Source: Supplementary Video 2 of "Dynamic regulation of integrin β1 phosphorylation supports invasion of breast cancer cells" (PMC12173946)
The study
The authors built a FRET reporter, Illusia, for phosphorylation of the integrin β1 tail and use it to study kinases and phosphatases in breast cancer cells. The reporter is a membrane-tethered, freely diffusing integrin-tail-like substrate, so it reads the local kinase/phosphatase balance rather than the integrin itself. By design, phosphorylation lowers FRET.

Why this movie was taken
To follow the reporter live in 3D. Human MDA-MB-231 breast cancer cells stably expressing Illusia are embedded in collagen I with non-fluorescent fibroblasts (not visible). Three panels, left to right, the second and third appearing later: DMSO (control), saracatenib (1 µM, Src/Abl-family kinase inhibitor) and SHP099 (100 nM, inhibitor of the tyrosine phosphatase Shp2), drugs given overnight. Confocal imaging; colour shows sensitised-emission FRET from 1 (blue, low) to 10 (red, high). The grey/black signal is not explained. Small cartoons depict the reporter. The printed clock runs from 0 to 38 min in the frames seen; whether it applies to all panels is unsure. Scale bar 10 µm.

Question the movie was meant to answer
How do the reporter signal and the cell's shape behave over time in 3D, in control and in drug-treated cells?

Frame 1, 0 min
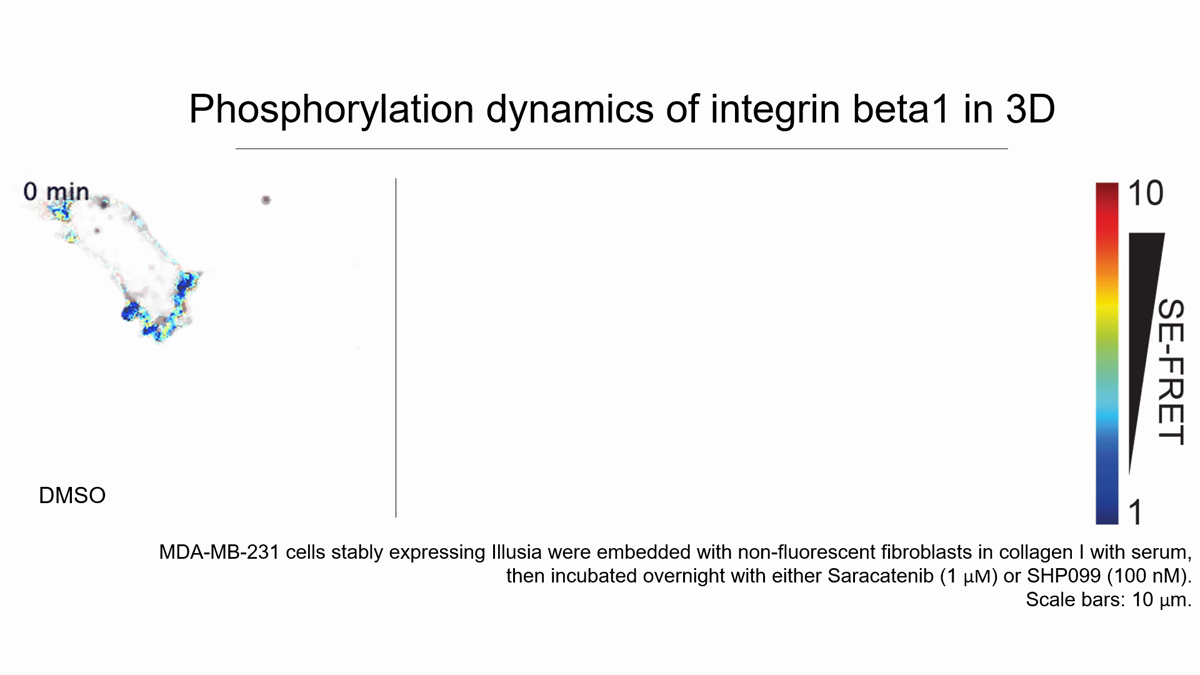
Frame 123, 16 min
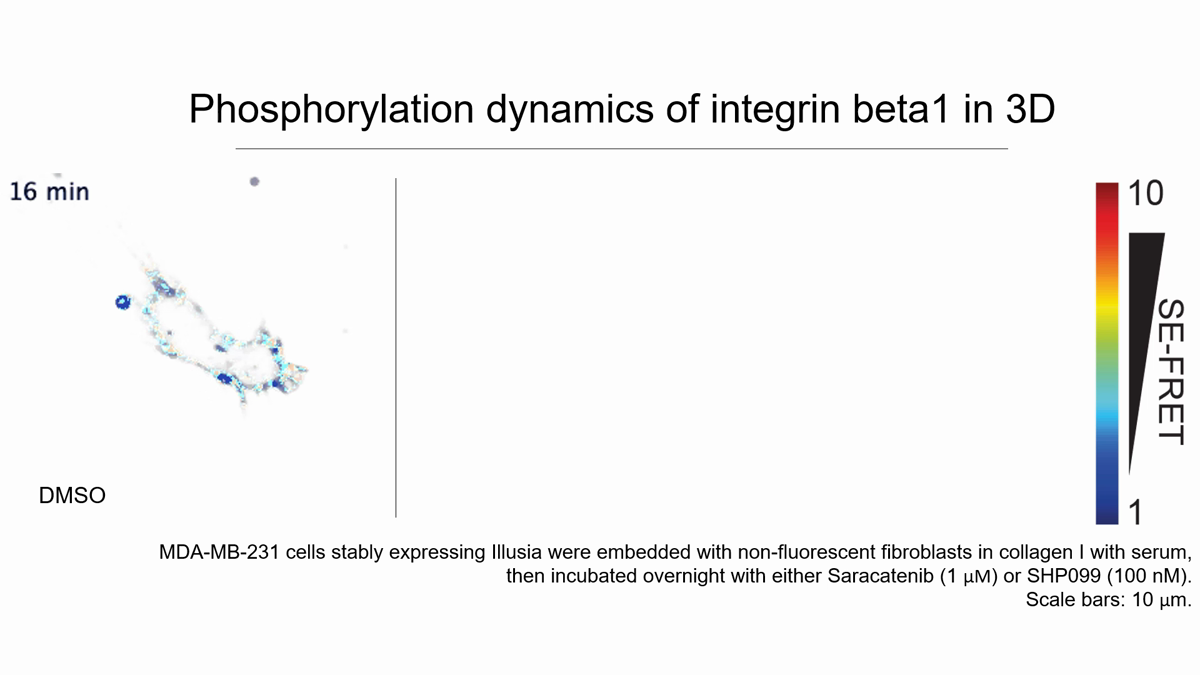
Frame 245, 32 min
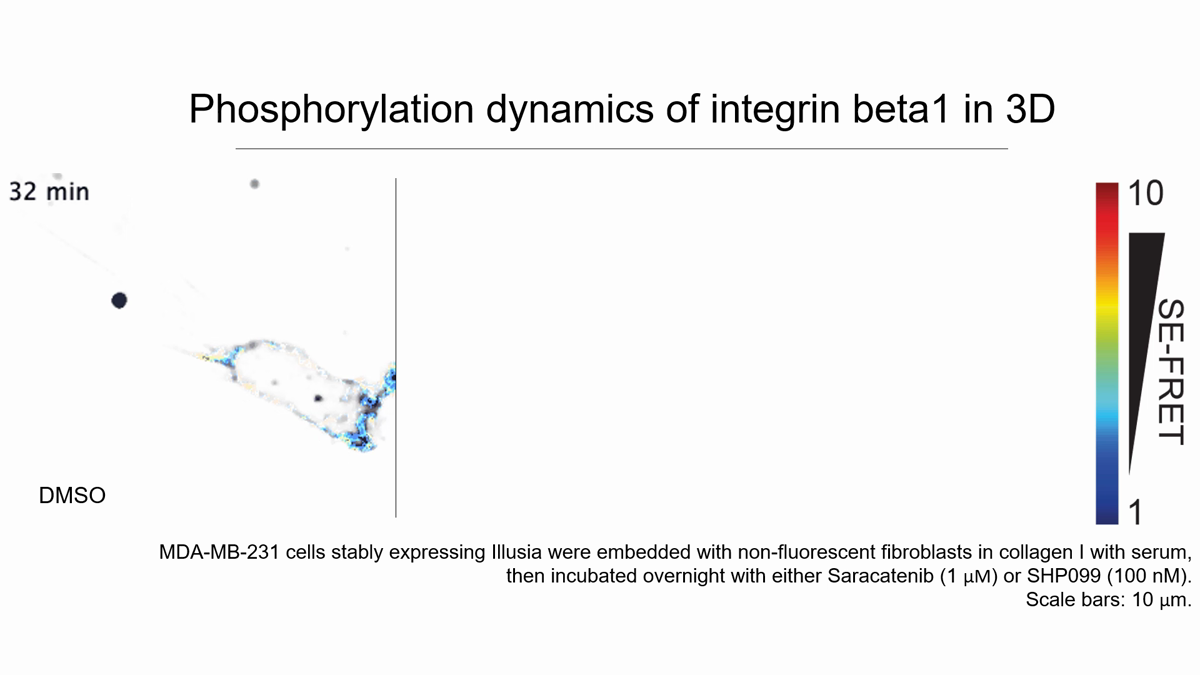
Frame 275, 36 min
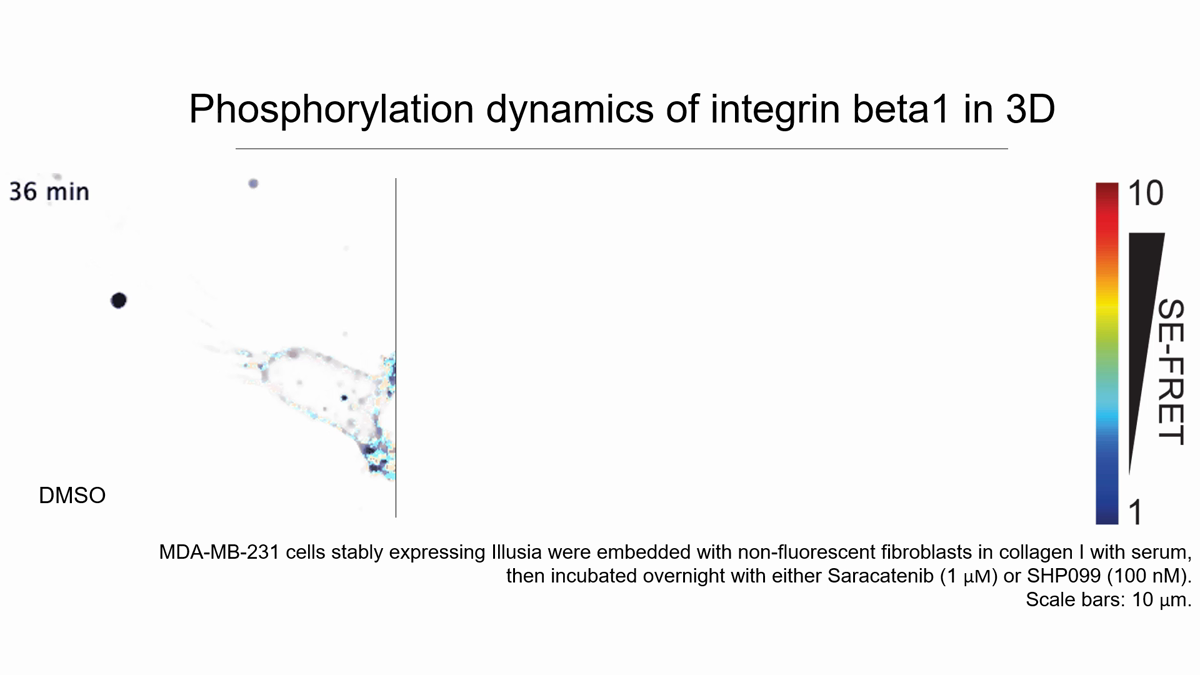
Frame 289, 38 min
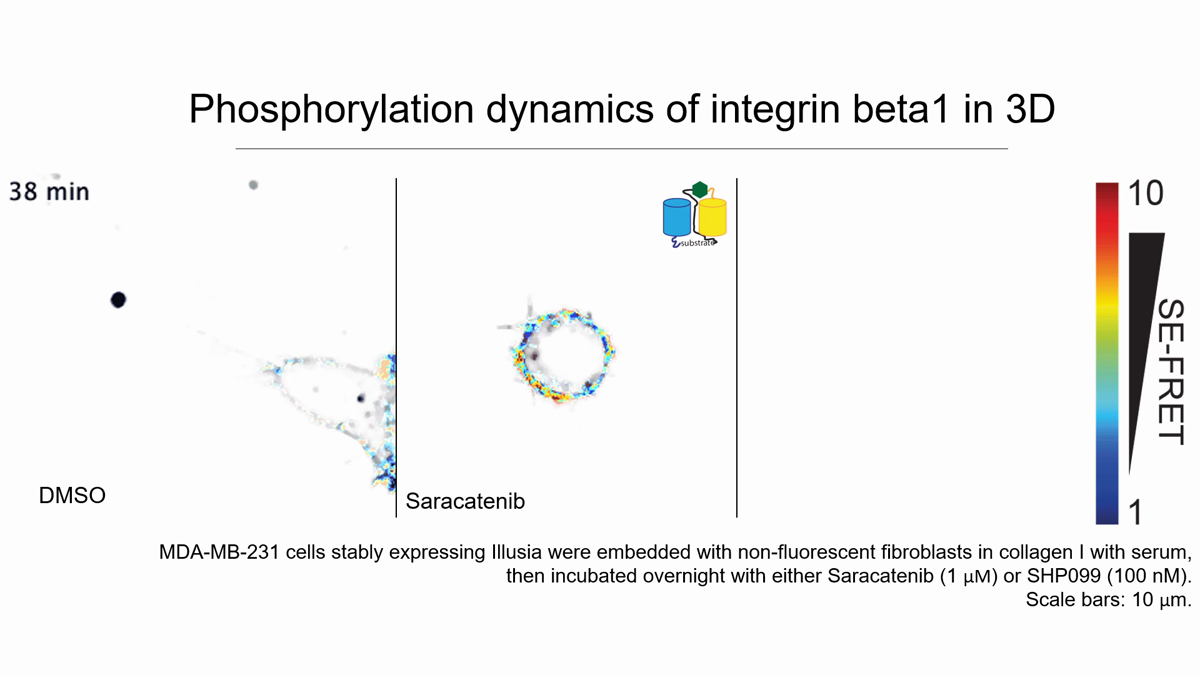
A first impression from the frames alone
A low-FRET, kinase-dominant zone stays at the front although the reporter diffuses freely. Frames show the densest low-FRET membrane at the lobed front at 0 min, along the flat front at 6 min, at the tip at 12 min, as a cap at 20-22 min and in the spreading arms at 30-32 min, while the flanks carry sparse signal. Established: a freely diffusing membrane probe should spread over microns within seconds to minutes. Inference: local phosphorylation at the front must be fast relative to diffusion, with resetting elsewhere, or the ruffled front traps the probe. This suggests the tail-kinase balance is part of the cell's polarity rather than a global state. Dense, folded front membrane may simply pass the display threshold more often.

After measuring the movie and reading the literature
Coloured front is real, not proven kinase zone
In the one control cell filmed, the front carries more coloured FRET signal than the flanks at 20 of 20 time points, but when membrane of similar brightness and crowding is compared the front's FRET level is no lower than elsewhere, so the movie does not show a kinase zone there.

What cannot be tested comes first: the movie gives no raw channels, no reporter-amount channel, no Y-to-F Illusia in a migrating cell and no diffusion measurement. The cause of the pattern is therefore inferred.

An invading breast cancer cell crosses the control panel, and its front is visibly the most coloured part. That holds in 20 of 20 time points of this one cell: about half of front membrane pixels carry colour, against about a fifth on the flanks.

The step from "most blue" to "kinase-dominant" is not supported. The front also has darker reporter signal, at 19/20 time points, and more high-FRET as well as more low-FRET pixels. Its raw coloured level is lower (4.4 against 5.1), but once membrane of equal brightness and crowding is compared the difference is about zero: +0.03 over 12 time points, -0.07 over 19. The same test finds the saracatenib cell higher than the control by about one level (20/20) and recovers an injected half-level shift, so the null is informative, though smaller shifts could be missed. Darker membrane reads lower in FRET in both cells that carry colour.

One result goes against a pure crowding account. Front membrane remains coloured more often after matching. My first packing measure cut the excess from +0.26 to +0.03, but one less influenced by colour leaves +0.11 (11/12 time points) and +0.10 over all (17/19). Crowding explains part, perhaps most, of the pattern.

The sign of that remainder is unsafe. The SHP099 cell, expected to be most phosphorylated, is darkest yet almost colourless (0.2%), and the saracatenib cell is more coloured at matched brightness. If colour means FRET above the display floor, a more coloured front is less phosphorylated. The grey layer is undefined, so this stays open.

Membrane folds and noisy ratios are documented sources of false polarity (PMC6679585; PMC8418531). Published biology points both ways: phosphotyrosine is high at the front in PMC11236710, Src activity falls at the protruding edge in PMC4531316. A Lyn-tethered Src reporter showed no apparent gradient before diffusion correction (PMC2517613).

The idea is already in the source. A reviewer noted front-rear differences in this video and the Discussion says phosphorylation "may be polarized". The figures of this reporter that I opened do not quantify it.

Verdict: a real visual pattern in one cell; mainly crowded membrane with an intensity-dependent index (55%), opposite sign (20%), real low-FRET front (15%), noise alone (10%). Raw channels and a Y-to-F reporter in migrating cells would decide.

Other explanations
1. Real kinase-dominant, low-FRET front, about 15%. For: raw coloured level lower at the front at 15/20; residual colour excess 17/19; phosphotyrosine is high at the front in other migrating cells (PMC11236710). Against: level difference vanishes on matching in a test that detects 0.5 level; high-FRET pixels also enriched at the front.
2. Opposite sign, about 20%: colour marks FRET above the display floor and grey marks FRET below it or unscored, so the coloured front would be HIGHER in FRET than grey flanks. For: the SHP099 cell, expected to be the most phosphorylated, is the darkest (136 against 39 in DMSO) yet only 0.2% coloured (21 frame groups), so missing colour need not mean weak signal; the saracatenib cell, expected high in FRET, is more coloured at matched grey and packing (+0.14, 18/20), and the control's front shows a residual colour excess; one 2D DMSO cell is warmer at its broad end (ED Fig. 6e; direction of travel unknown). Against: the grey layer is never defined, the SHP099 panel may be rendered differently, and the SHP099 still in ED Fig. 6d has some blue.
3. Ratio noise or bleed-through as sole cause, about 10%, and a contributor to the rest. NFRET is calculated per pixel; noisy division makes false edge gradients (PMC8418531). Raw channels needed.
4. Slow diffusion or trapping at the front: not testable, no FRAP; no probability given separately.

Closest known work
Nearest: PMC12173946 (source, opened in passages and figures): same movie, same front-rear remark and polarity inference. Left over here: only the measurement (front colour excess 20/20 time points, 1 cell) and the finding that the level difference vanishes on matching, plus the untested diffusion argument.
Others, all opened in passages:
- PMC6679585: filopodia, ruffles and folds give false local enrichment of membrane probes. Same artefact class; intensity not FRET, C. elegans zygotes.
- PMC8418531: noisy ratios create false FRET gradients at cell edges. Different sensors.
- PMC2517613: membrane-tethered Lyn-Src reporter shows no significant apparent gradient after EGF until diffusion is subtracted. Same diffusion argument.
- PMC4531316: Src activity FALLS at the protrusive edge of endothelial cells released from confinement; opposite to the proposed sign.
- PMC11236710: phosphotyrosine high at front, low at back, through polarised PTP1B. Same idea, different readout.
- PMC6755999: Src and SHP2 oppose each other on vimentin. Same enzyme pair, different substrate.

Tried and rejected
- Raw level difference as evidence of kinase activity: rejected after matching.
- My own stronger claim that packing removes the colour excess: narrowed. It held with the first packing measure but not with a colour-tolerant one (+0.11, 11/12).
- Looped clips: the control loops, so only its first pass was used; the 41 saracatenib groups in a check include repeats and were replaced by 20 first-pass groups in a check.
- Thresholds: chroma 25/40/60 and front cuts 0.6/0.7/0.8 never gave a matched lower front beyond -0.02.
- Grey-only matching leaves -0.15 to +0.15 in level and does not remove the colour excess.
- A check's saracatenib/SHP099 part crashed on frame numbering; redone in a check.
- Eight literature searches (seven listed calls returned here) found no other Illusia study; counted correctly this is seven searches.

